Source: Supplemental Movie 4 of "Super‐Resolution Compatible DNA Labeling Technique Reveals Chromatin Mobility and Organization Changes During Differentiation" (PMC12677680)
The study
The authors made a far-red fluorescent nucleotide (silicon rhodamine dCTP, SiR-dCTP) and carry it into living human induced pluripotent stem cells (iPSCs) and neural stem cells with a synthetic transporter, SNTT1. Replicating cells build it into their DNA, so labelled stretches of chromatin appear as foci that can be tracked by time-lapse microscopy during neural differentiation.

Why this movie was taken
It is an imaging control, including for vibration of the microscope system. Top row: live iPSCs; bottom row: iPSCs labelled the same way, then fixed with 3.7% formaldehyde for 10 min. Columns, left to right: total DNA (live-cell DNA dye, grey), SiR-dCTP foci (grey), and the overlay (DNA cyan, SiR-dCTP magenta). Airyscan imaging, 5 z-planes per channel, one frame every 5 s, 200 frames; the printed clock runs from 0 to 995 s. The supplement gives the scale bar as 50 µm, but this looks too large for single nuclei, so the scale is uncertain.

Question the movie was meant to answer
How do the nuclei and their labelled foci behave over time in live and in fixed cells under the same imaging?

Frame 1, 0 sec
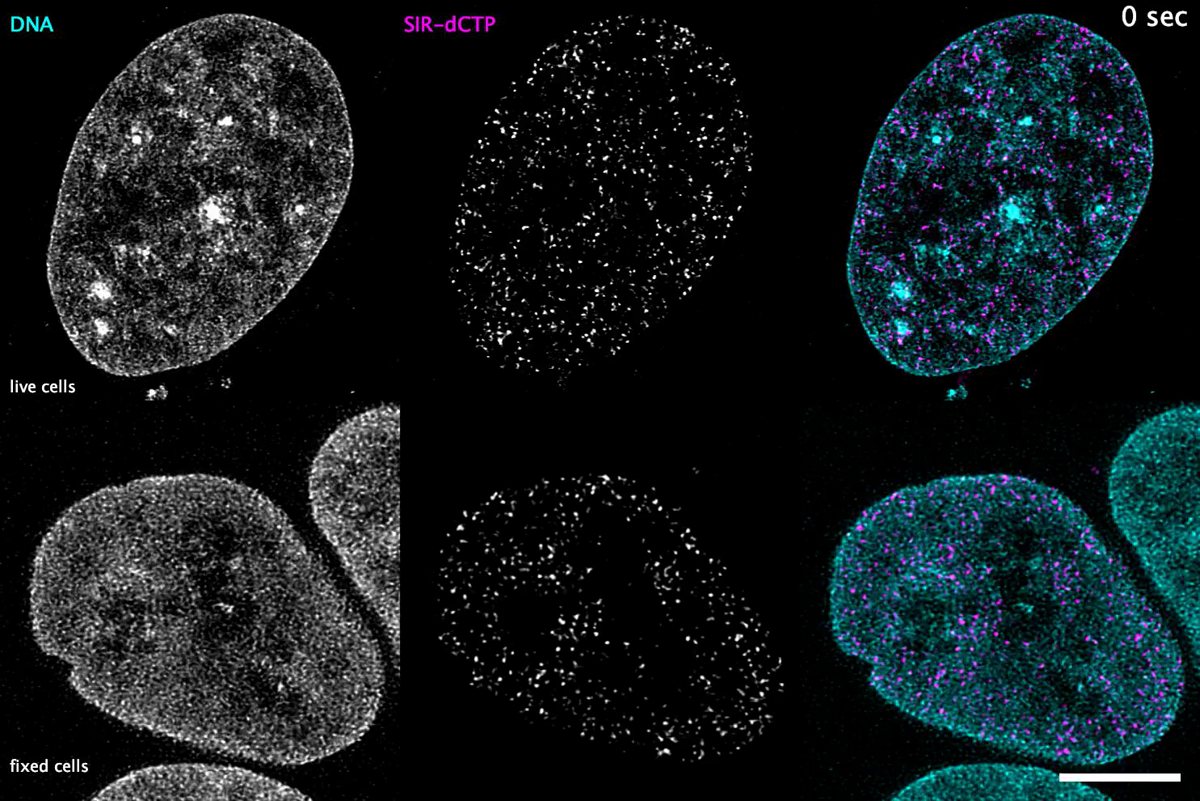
These are interphase nuclei of human iPSCs, in which chromatin fills the space between nucleoli and is partly anchored to the lamina beneath the nuclear envelope. DNA polymerases built SiR-dCTP into growing strands during an earlier S phase, so each focus marks a stretch of chromatin that was replicating while the nucleotide was available. In living cells generally, such domains jiggle within a confined space, driven by thermal and ATP-dependent forces, while the cytoskeleton can shift, turn or deform the whole nucleus. Fixation should stop both kinds of motion, so whatever movement remains in the fixed cell estimates vibration, drift and localization error; labelled foci in fixed HeLa and IMR90 cells have served as the same control (PMC10617993).

At time zero the live nucleus is intact and smooth-edged, with a thin peripheral DNA rim and several dense clumps, probably compact heterochromatin. Its hundreds of foci spread through the chromatin and are scarce where DNA is sparse. Most lie outside the clumps simply because clumps fill little of the nucleus; per area, the densest DNA carries rather more foci than the rest, so compact DNA was not excluded from labelling, though clumps differ. The fixed nucleus has more even DNA staining and a small notch in its edge; its foci also avoid the DNA-poor regions, probably nucleoli. The texture difference could reflect fixation, altered dye binding or cell-to-cell variation. Neither nucleus shows condensed mitotic chromosomes, and motion cannot yet be judged.

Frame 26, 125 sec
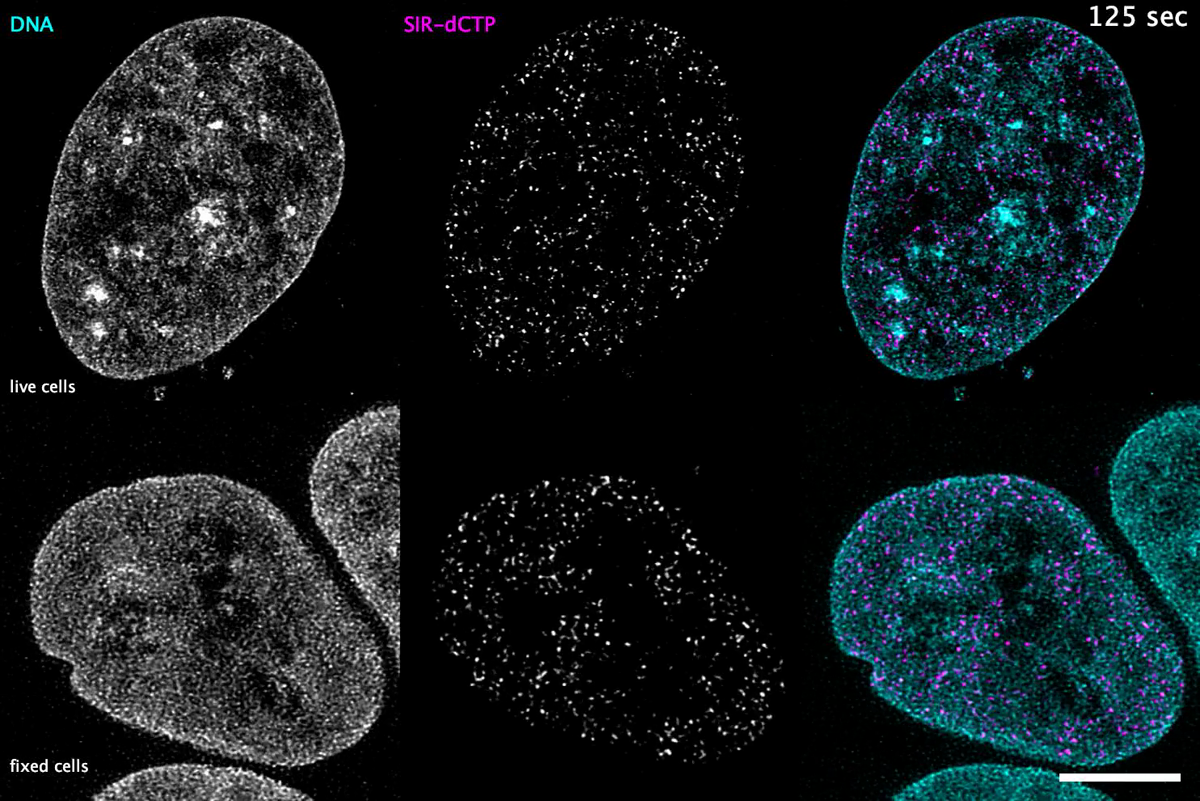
The live nucleus is being moved and slightly reshaped while its chromatin keeps its large-scale arrangement. It shifts slowly and steadily sideways by a few percent of its width. Its upper dense clumps move about three times as far as those near its lower end, and the lower right flank flattens into a shallow dent. Stage drift would displace everything equally, so this unevenness points to slight turning or deformation, probably from cytoskeletal forces on the envelope. The clumps hold their relative order, consistent with chromatin behaving as a connected, lamina-anchored network.

Within that network the labelled domains jiggle. Relative to their neighbours, live foci typically step about 0.4% of the nuclear width every 5 sec, against under 0.2% in the fixed cell. Their squared displacement grows about 2.5-fold between 5 and 60 sec, much less than free diffusion would give, whereas it stays flat in the fixed cell. This fits confined chromatin motion that crosslinking stops. Total live SiR-dCTP signal has already fallen by about 15%.

The fixed nucleus keeps its outline, notch and foci in place. Its DNA grain differs from frame to frame, but the averaged pattern persists, so this is imaging noise. Lateral vibration and drift are therefore small in that recording.

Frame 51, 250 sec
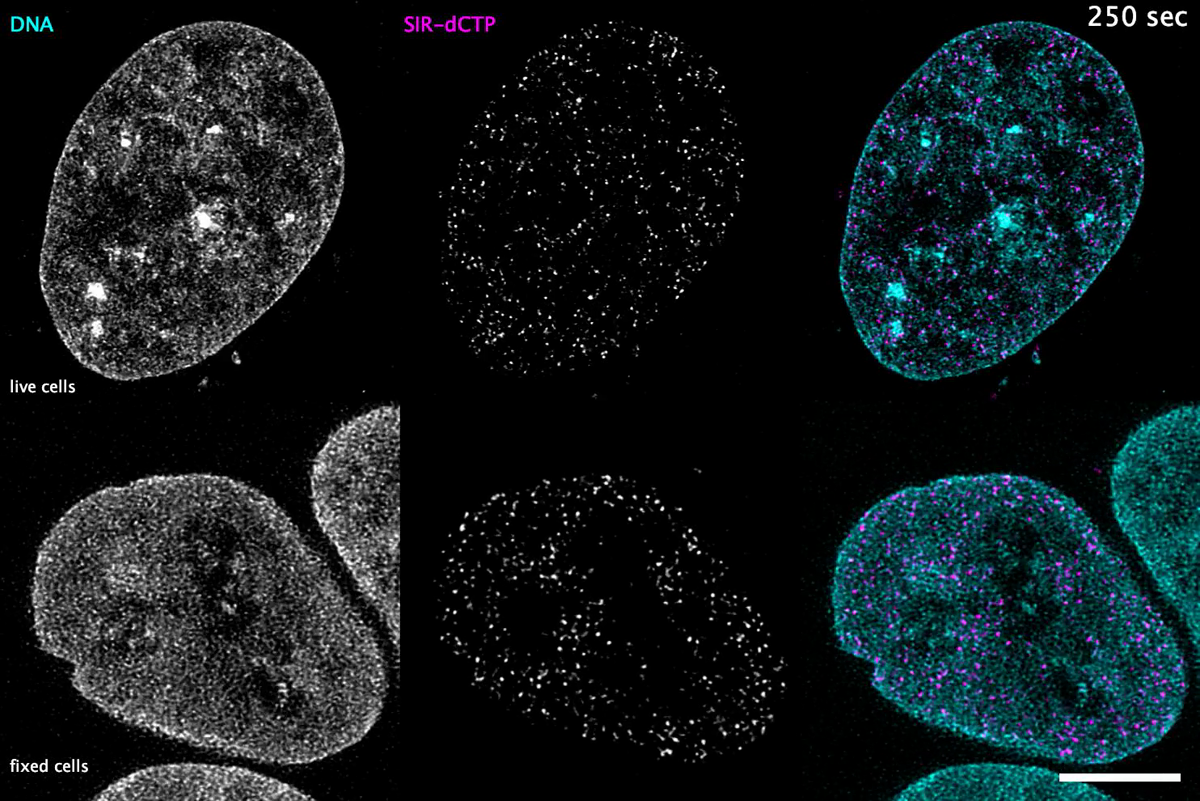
The live nucleus keeps deforming gently, but its sideways shift has slowed. The shallow dent in its flank has smoothed out, so the nucleus was probably pressed briefly and sprang back. The upper, central and flank clumps slide a little toward the lower end, while the two near that end stay put or move slightly the other way. Turning alone would also shift the top and bottom sideways in opposite directions, which I don't see, so shear or slight compression along the length fits better; the long axis has shortened by about 1 to 2% since the start. The two lower clumps keep their size and brightness, so nothing shows compaction. Dye-positive specks just outside the nucleus change position and come and go, probably moving vesicles or mitochondrial DNA, consistent with an active cytoplasm.

Live SiR-dCTP signal has declined steadily to about 70% of its starting value while DNA signal is nearly unchanged, so photobleaching is the likeliest cause. Live foci go on jiggling in a confined way, more than the fixed ones.

The fixed nucleus keeps its notch, its foci and most of its SiR-dCTP signal. Its DNA grain flickers around a constant pattern, so axial drift need not be invoked.

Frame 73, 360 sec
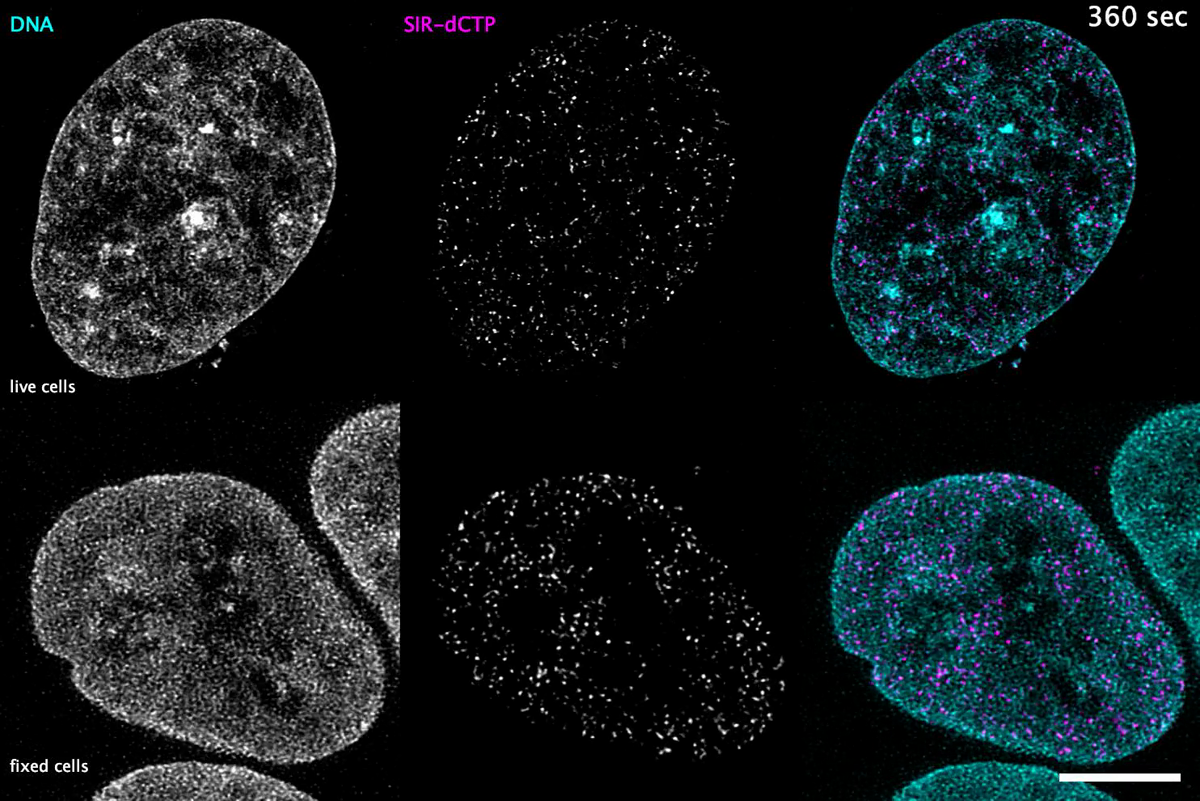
The live nucleus is on the move again: after little displacement for the first half-minute or so, it slides sideways in its original direction by about 3% of its width. Both edges and all the dense clumps travel together by similar amounts, and the fixed nucleus moves far less, so cytoskeletal force on the envelope is a likely cause, though drift peculiar to the live recording could add to it. The lower right flank is again faintly indented.

At 360 sec the two lower clumps and the right-hand one dim, the lowest most, and the chromatin texture looks like a more open mesh. All three were bright at 355. The lower two also dimmed in the single frame at 270 sec and recovered by the next. Heterochromatin is unlikely to disperse in 5 seconds, and the SiR-dCTP foci show no matching disturbance, so this is more likely a lapse in the DNA channel, perhaps a small shift of its imaged planes, than decondensation or nuclear tilt.

The dye-positive specks gather against the envelope, moving independently of the nucleus. The fixed nucleus keeps its notch and focus clusters. Live SiR-dCTP signal continues its smooth fading.

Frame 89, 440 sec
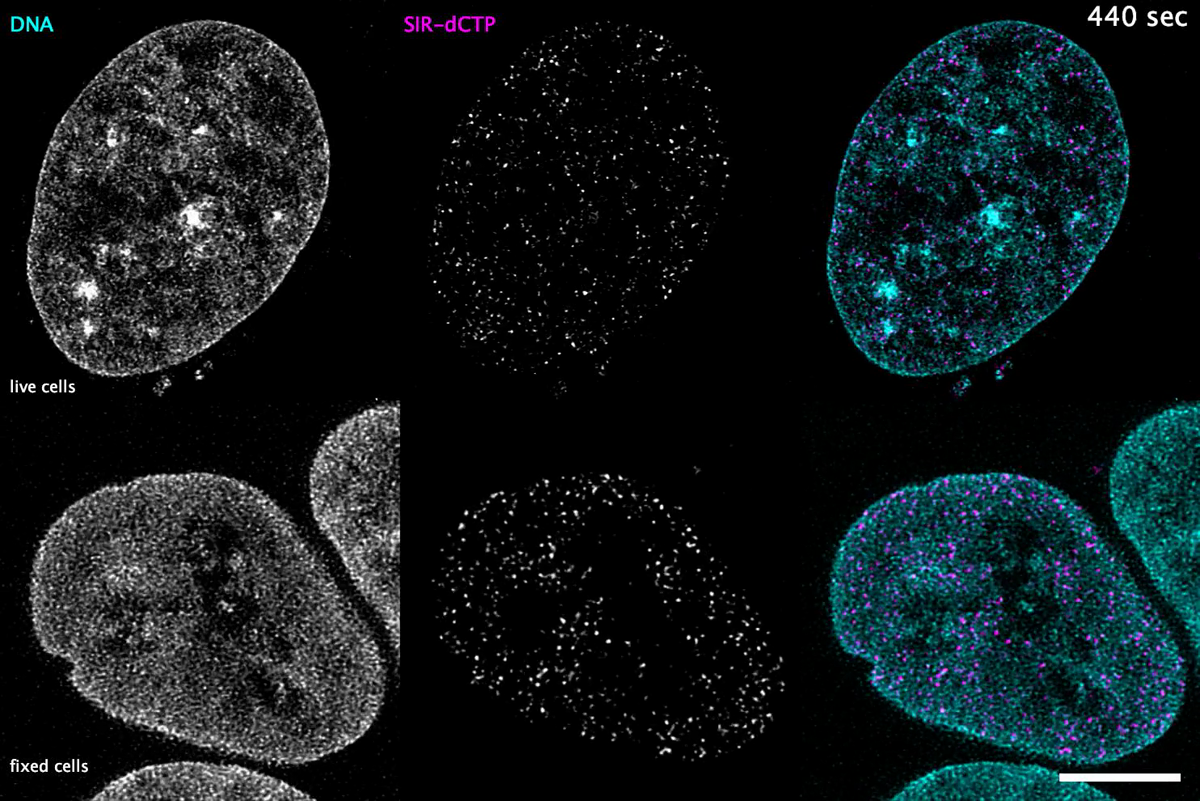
The lowest dense clump of the live nucleus is bright again at 365 sec, one frame after nearly vanishing, and stays visible through 440 beside its larger neighbour. Heterochromatin would hardly disperse and reassemble in the same place within 5 seconds, so the dimming and the open mesh at 360 were a momentary lapse in the DNA channel, perhaps a small excursion of the imaged planes, with no lasting chromatin change.

The nucleus keeps creeping in its original direction, now slowly and steadily by about 2% of its width, and its flank rounds out again. Upper clumps move with the edges while the central and lower ones lag, so the interior still strains slightly without losing its arrangement. The labelled domains go on jiggling relative to their neighbours while the fixed ones stay put.

The dye-positive specks leave the envelope and separate into two clusters. Both show faint SiR-dCTP signal, so they could be vesicles retaining probe or labelled mitochondrial DNA, unless signal leaks between channels. The fixed nucleus keeps its outline and main focus clusters.

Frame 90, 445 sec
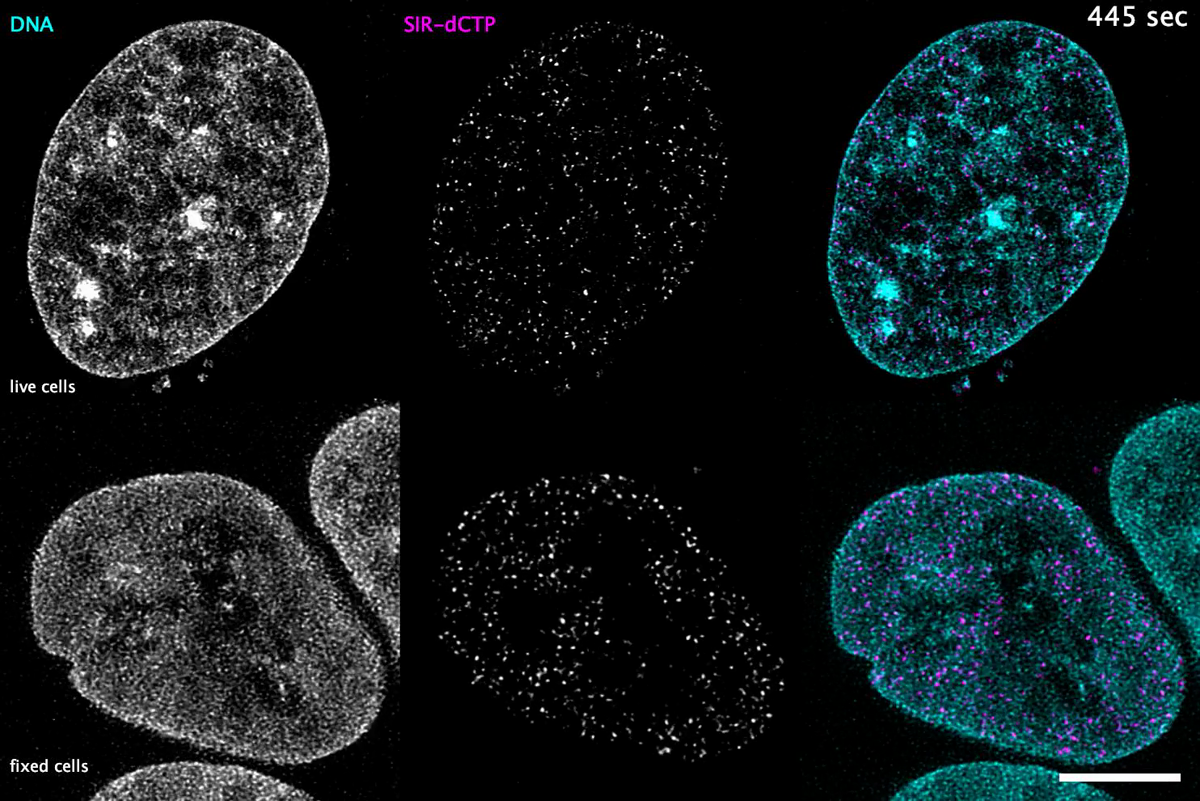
The live nucleus barely travels in these five seconds, but its flank dents just beside the right-hand clump, a small local deformation that fits brief pressure on the envelope. The dense clumps shift hardly at all, so the large-scale chromatin arrangement holds.

The DNA looks coarser and more open only because the whole nucleus is about a quarter brighter in this one frame. The dim interior brightens as well as the dense DNA, and the SiR-dCTP signal does not rise with it, so illumination, detection or image scaling changed for the DNA channel; decondensation would redistribute signal, not raise it everywhere. This frame therefore says nothing about chromatin compaction.

The live SiR-dCTP foci step by about 0.4% of the nuclear width relative to the overall shift, roughly twice the apparent step of fixed foci over the same interval. Fixed steps give the localization error, so most of the live excess is probably real chromatin motion. The cytoplasmic specks rearrange slightly without travelling far.

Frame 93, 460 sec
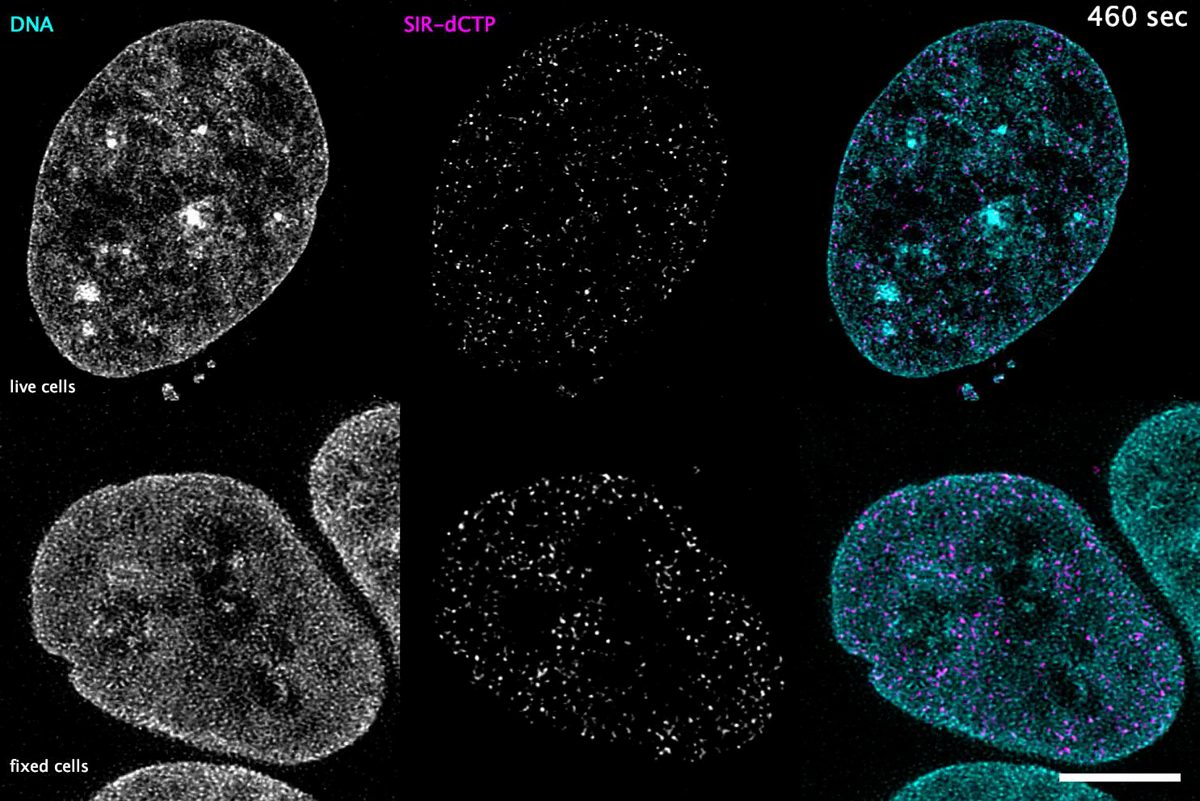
The live nucleus has almost stopped travelling, but its envelope stays locally indented. The dent beside the right-hand clump persists for all 15 seconds with little change in depth, about 1% of the nuclear width, so the local load is probably sustained, perhaps by cytoskeleton or a neighbouring organelle. The dense clumps barely move, and the chromatin just inside the dent is not visibly dragged along.

The DNA seems to switch between an open mesh and a finer texture every 5 seconds, but this follows overall brightness: the whole nucleus is about a quarter brighter at 445 and 455 sec and normal at 450 and 460, with the clumps in place and no matching change in SiR-dCTP signal. The switching is an imaging effect, and chromatin compaction does not visibly change.

Outside the envelope, the larger dye-positive cluster moves away from the nucleus and tightens, while its companion splits into two specks, which fits independent organelle movement.

The fixed nucleus keeps its outline and focus pattern; its DNA grain varies only as imaging noise would make it.

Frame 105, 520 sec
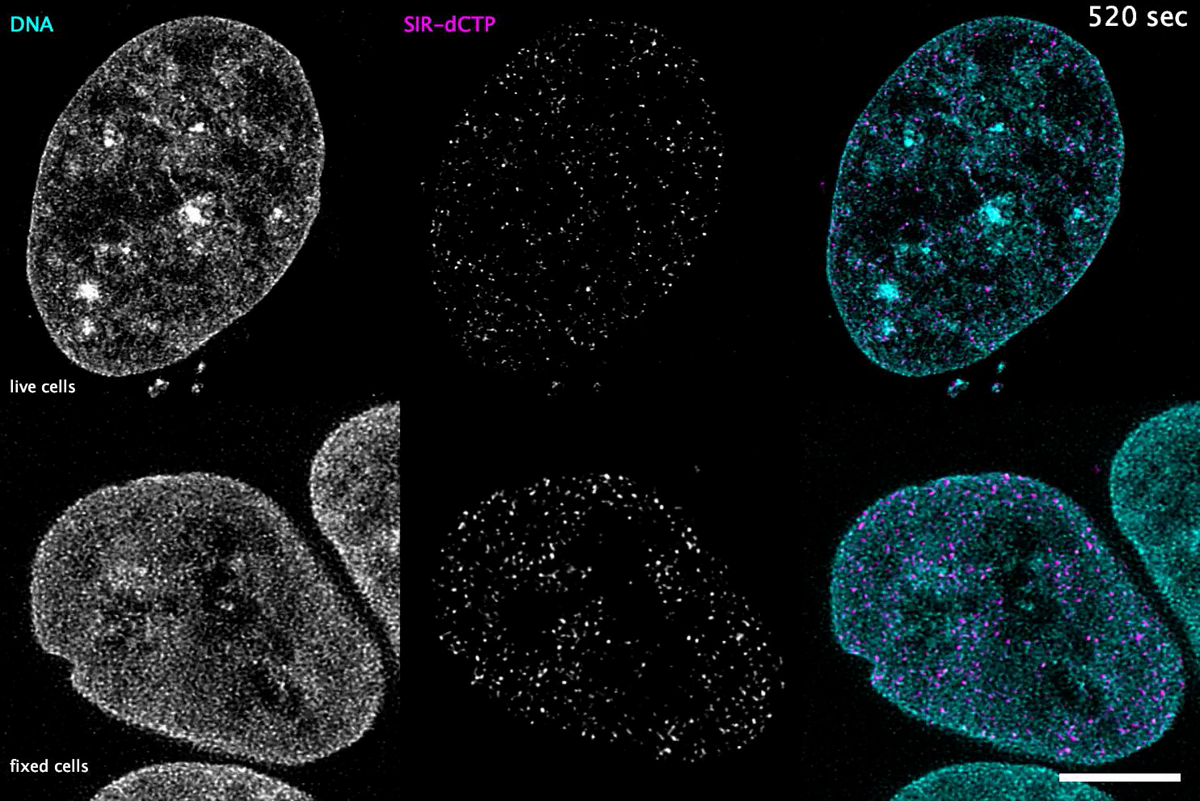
The live nucleus holds its large-scale chromatin order while gently reshaping, and it may be starting to turn. The right-hand clump climbs by 1 to 2% of the nuclear width and the upper and central ones move less, while the lower two barely move; together this amounts to about a degree of rotation. The flank dent is deepest at about 485 to 490 sec, when it lies a little above the right-hand clump, and it fluctuates without disappearing up to 520, so the load on the envelope is sustained but uneven.

A thin DNA-rich strand running from the central clump is distinct. It could already be made out faintly at the start and more clearly at 300 to 340 sec, so it is a lasting feature, perhaps a chromatin fibre bundle or heterochromatin along an envelope infolding, rather than new compaction.

The larger cytoplasmic cluster vanishes at 470 while its companions stay visible, is faint at 480, returns by 490, lies against the envelope at about 500, then moves off. Selective loss favours the cluster itself moving out of the imaged planes, probably as a mobile organelle, over refocusing alone.

The fixed nucleus keeps its outline, notch and main focus clusters, so its crosslinked chromatin still shows little lateral motion.

